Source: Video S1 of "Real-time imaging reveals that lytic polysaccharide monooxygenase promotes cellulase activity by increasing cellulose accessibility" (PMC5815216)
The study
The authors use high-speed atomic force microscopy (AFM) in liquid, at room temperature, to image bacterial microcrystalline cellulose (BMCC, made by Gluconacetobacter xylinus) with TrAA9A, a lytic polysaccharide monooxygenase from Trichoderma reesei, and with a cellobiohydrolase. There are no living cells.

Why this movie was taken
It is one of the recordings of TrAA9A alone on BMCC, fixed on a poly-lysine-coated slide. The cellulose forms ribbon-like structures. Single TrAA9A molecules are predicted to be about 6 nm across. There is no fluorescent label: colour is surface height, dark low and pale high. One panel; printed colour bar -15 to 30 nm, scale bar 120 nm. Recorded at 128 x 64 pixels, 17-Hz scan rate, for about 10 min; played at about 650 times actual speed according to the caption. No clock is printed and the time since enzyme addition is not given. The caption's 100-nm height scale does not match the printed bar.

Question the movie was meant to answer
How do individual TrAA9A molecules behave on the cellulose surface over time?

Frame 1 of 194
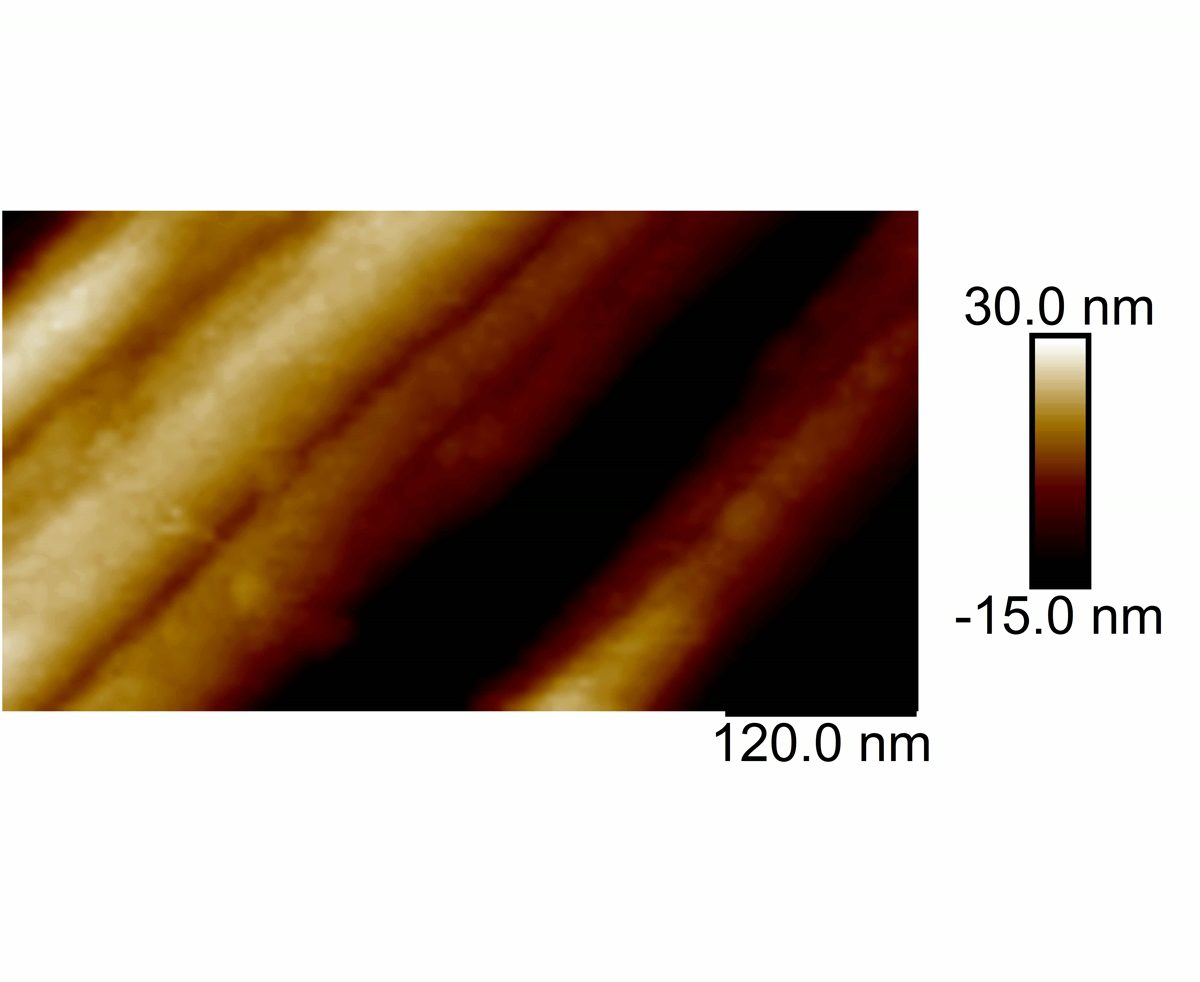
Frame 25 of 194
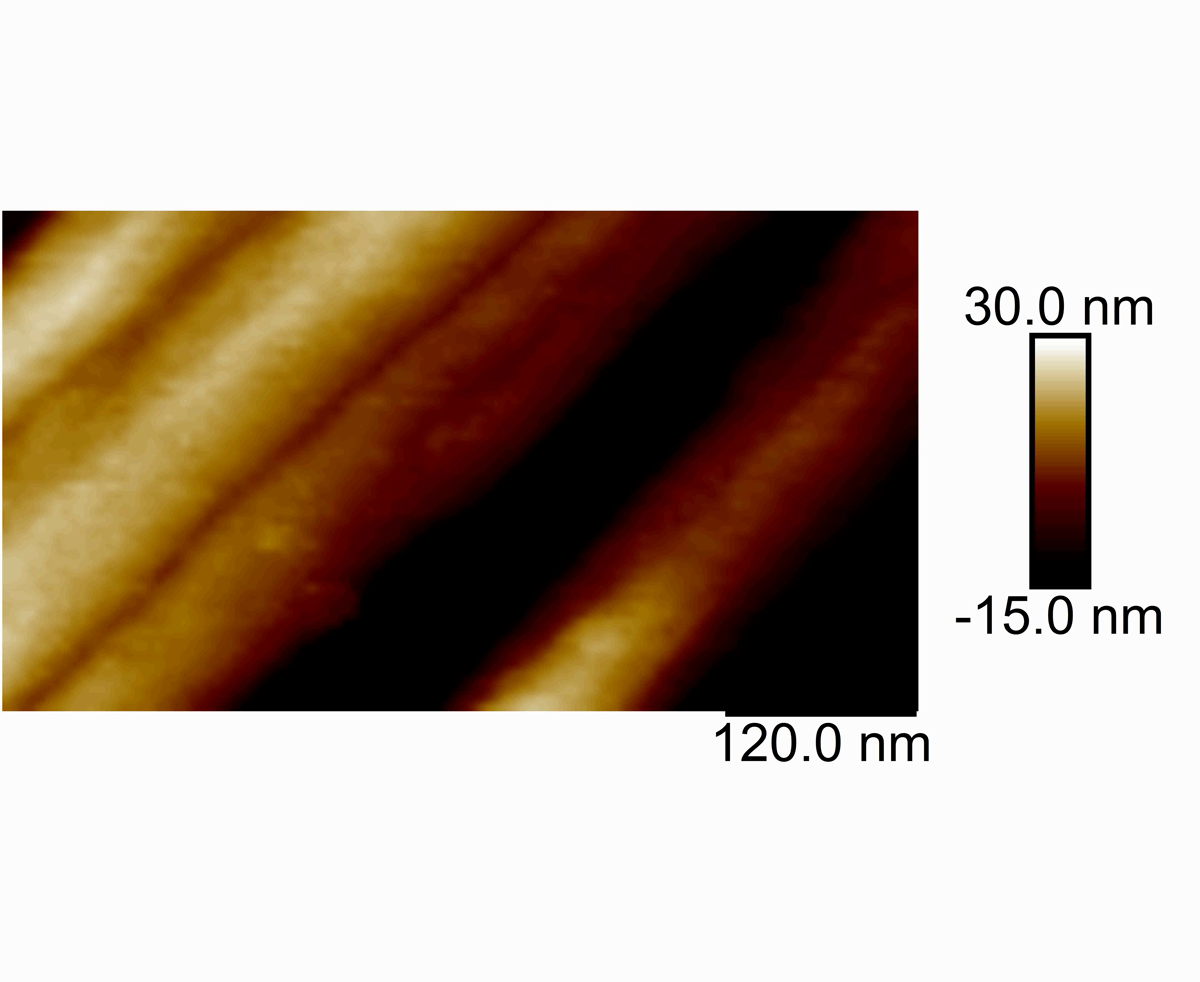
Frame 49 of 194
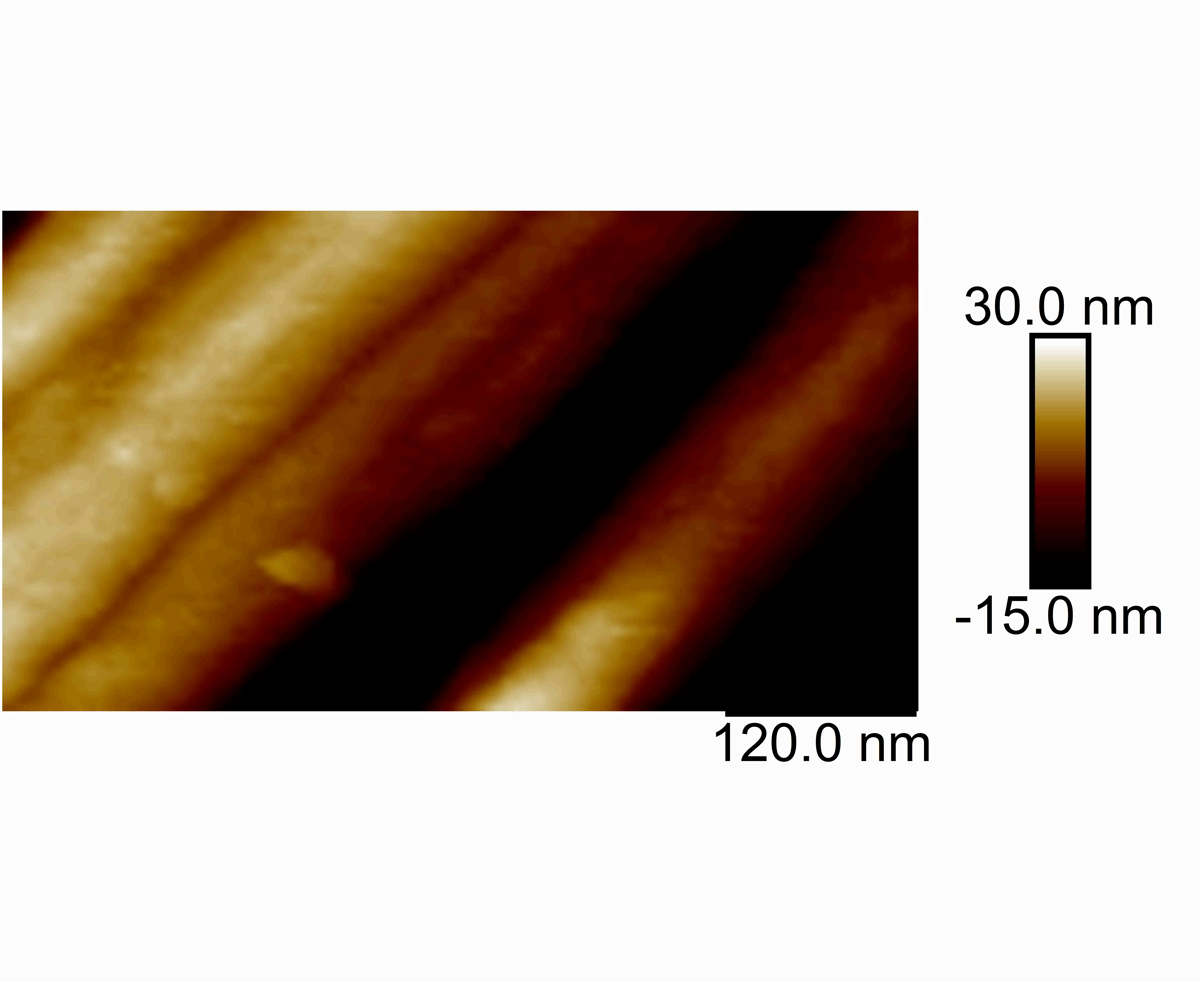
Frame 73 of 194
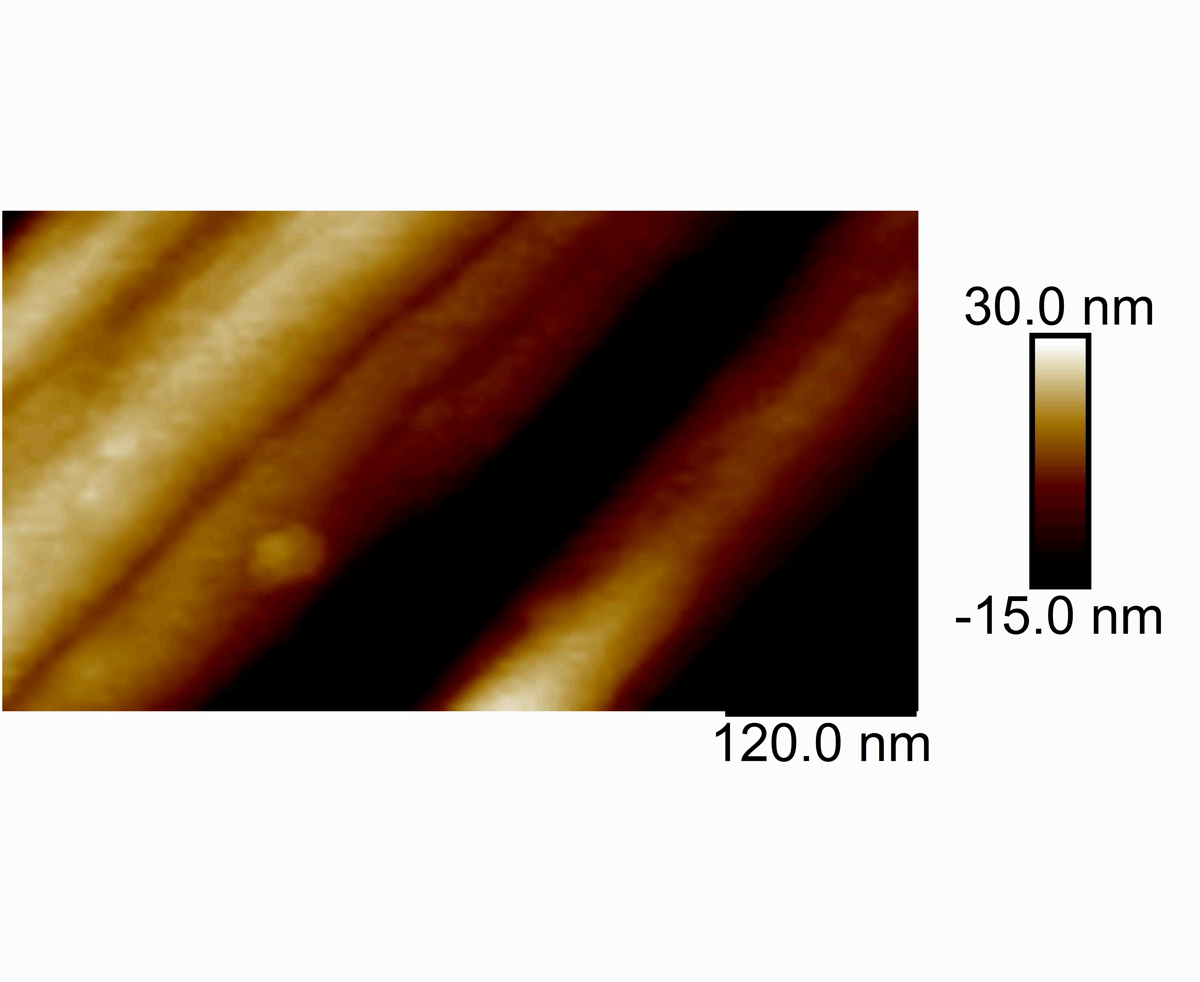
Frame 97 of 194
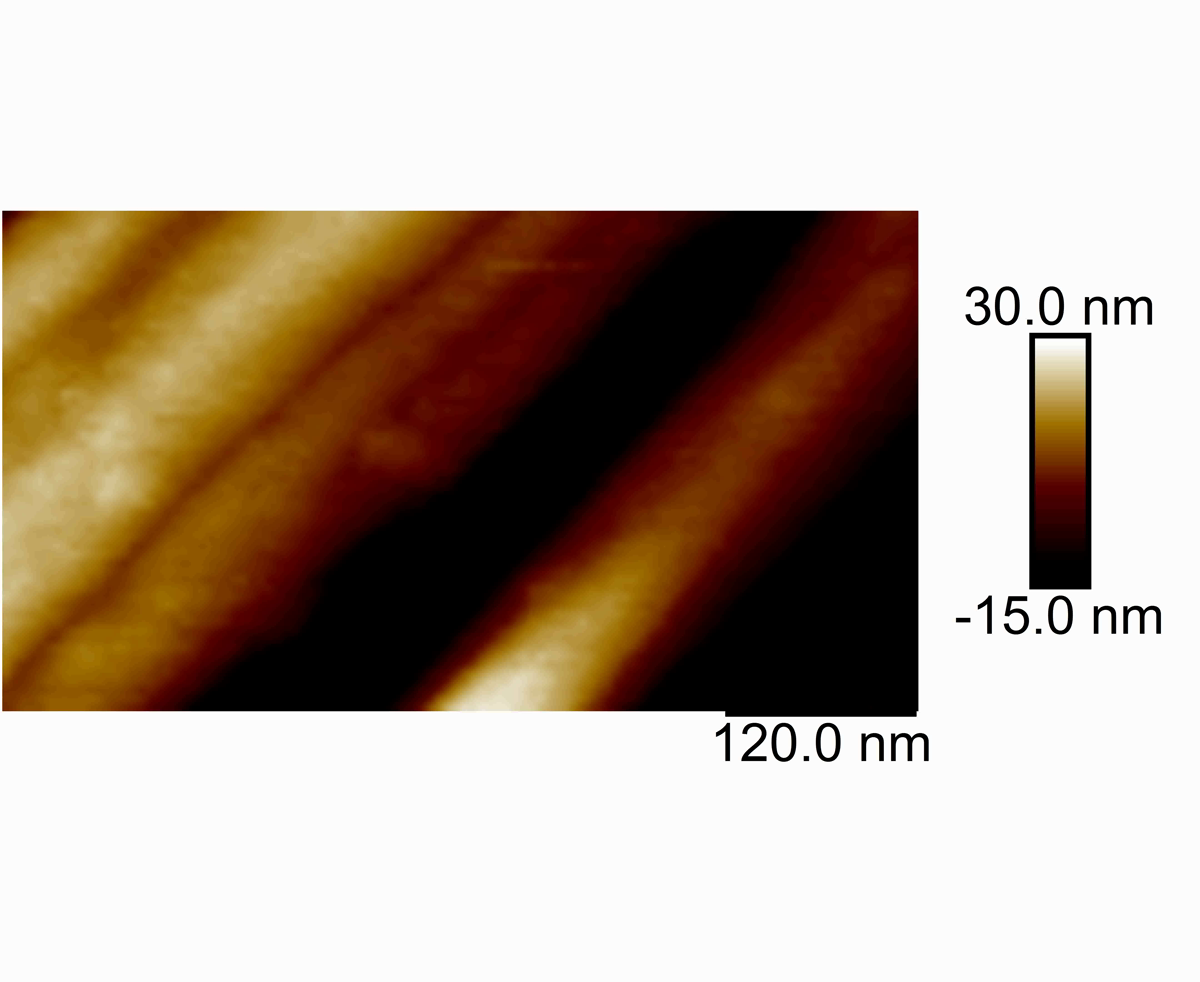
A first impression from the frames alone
Two separate bumps move lengthwise along the cellulose in the same direction while nearby landmarks stay put. Seen: a rounded bump on the thinner ribbon's crest lies progressively farther along the axis in frames 1, 6 and 11 and is no longer distinct by frame 17. A lower-strand bump later shifts about 30 nm the same way (notes). The flank patch does not follow, so field drift is not enough. Known: AA9 enzymes have a flat binding face and this one also has a cellulose-binding module; notes cite AFM of two other AA9s that did not move. Inference: a weakly held TrAA9A, perhaps gripping through the module, may diffuse or slide along a chain track. A tip push or a moving loose chain end would also fit.

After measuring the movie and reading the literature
Two bumps shift along cellulose, one after another
In one recording of cellulose with an oxidising enzyme, one small bump slid about 40 nm along a ribbon and a second, still until then, later slid about 30 nm the same way on a neighbouring strand; why they moved, and whether they are enzyme, is untested.

The tests that would show why these bumps move cannot be run here: there is no enzyme-free movie, no retrace, no change of force or scan angle. What follows settles the motion, not its cause.

Both bumps named by the first reader do move, 2 of 2, in this one movie. The file holds 97 scans, each shown twice. On the thin ribbon's crest a compact bump advances from 154 to 195 nm over scans 1-7, 6.8 nm per scan, then fades. Over four scans it shifts 43 pixels while the bundle's bump and texture shift 2-3, so field drift does not explain it. Measured against the lower bump, the gain is about 37 nm but the steps are uneven and one of six goes back, so steadiness is less secure. The lower-strand bump stays put until about scan 10, then travels about 30 nm the same way by scan 13. The movements are sequential. In a blind search of 986 patches, six of the eight moving hits are overlapping views of these two bumps; the other two go opposite ways.

What moves is unclear. Protein particles lead, because the features are compact and one starts from rest. Against this, they look 20-35 nm wide where the paper gives 6-10 nm. Texture ahead of the crest bump sometimes correlates forward, weakly. Two bulges on the thin ribbon's edge also travel up-right, in scans 1-6 and 11-17, more like a shifting fibril or twist than one enzyme. Tip pushing is open: vertical offsets suggest the slow scan reverses each time, which argues against slow-axis pushing only.

It does not repeat. In Video S2, 53 tracks average -1.3 nm and the only one beyond 20 nm goes backward. In the main movie, long noisy tracks split six to six. The shared direction of four early movers may be coincidence.

The paper already claims that TrAA9A moves along, across and between ribbons, stop-and-go, at 0.25 nm/s. The crest shift, at 1.1-1.8 nm/s, is faster and I did not find it described. Figure 2a follows only the lower strand, and between 24 and 56 s its arrow seems to switch bumps, since both are present in scans 11 and 12. Two other AA9 enzymes were immobile in AFM.

Verdict: the displacement is real, its general kind is the paper's own claim, and enzyme identity, sliding, module grip and chain tracks are untested.

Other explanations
Tip-driven transport of a weakly held particle (about 25%). FOR: ribbons lie oblique to the fast axis, so lateral force could have an along-ribbon component (inference); shared early direction; tearing and streaks at bumps. AGAINST: vertical offsets alternate between scans (bundle: odd-to-even -2.8 +/- 1.4 px, even-to-odd +4.9 +/- 2.2 px; thin ribbon weaker, 0.0 and +2.3 px), suggesting the slow axis reverses, yet the bump advances in both classes. That speaks against slow-axis pushing only and is indirect; a first test of scan direction was inconclusive. Fast-axis pushing is untested.
Moving cellulose structure: loose fibril end, twist or edge front (about 25%). FOR: two outward edge bulges, 8-11 nm high, travel the same way on the same ribbon; the crest bump is broad and fades in place; texture ahead has weak forward correlation. AGAINST: texture behind shows no consistent advance; the bump is compact; the lower bump has no such edge feature. A mixture is plausible.
Field drift, display or chance (about 5%): against it stand the static bundle reference and the blind-template null.

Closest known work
Nearest: PMC5815216 (source, opened): the same movie and the same claim that TrAA9A moves along ribbons. Left as new: one crest bump's near-steady ~40-nm shift, its higher speed than the stated mean, the travelling edge bulges, and a probable identity swap in Fig. 2a.
PMC5638905 (opened, passages): real-time AFM of NcLPMO9F and NcLPMO9C; none of >=400 C1-oxidising molecules moved before desorption and the module-bearing C4 enzyme was also immobile. Same method and enzyme family, opposite result, different enzymes and substrate.
PMC12699106 (opened, passages): single-molecule TIRF of TtAA9E; ~82% stay ~14 s, ~16% ~60 s; the passages read give binding times, not motion.
PMC8390518 (abstract only): TrCel7A tracked moving processively on cellulose; different enzyme with a known mechanism.

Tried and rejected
Whole-image phase correlation: locked at zero in x, not used for along-ribbon drift. Running-template tracking slipped to edges after about scan 9; fixed-template positions after scan 9 are erratic. Gaussian fit to the flank patch: unstable, width at its limit, so the first reader's own landmark could not be used to better than several nm; lower-strand texture was used instead. Windowed displacement in short patches: scattered, no clear result. Top-versus-bottom test of scan direction: inconclusive. Whole-movie linked tracks: noisy, 6 forward and 6 back. First blind-template run returned nothing; rerun at half resolution. Search for tip-displacement artefacts on cellulose found nothing relevant. Claim that both bumps move together: rejected, they are sequential. Fig. 2a times do not fit a uniform scan interval, so speeds are a range.

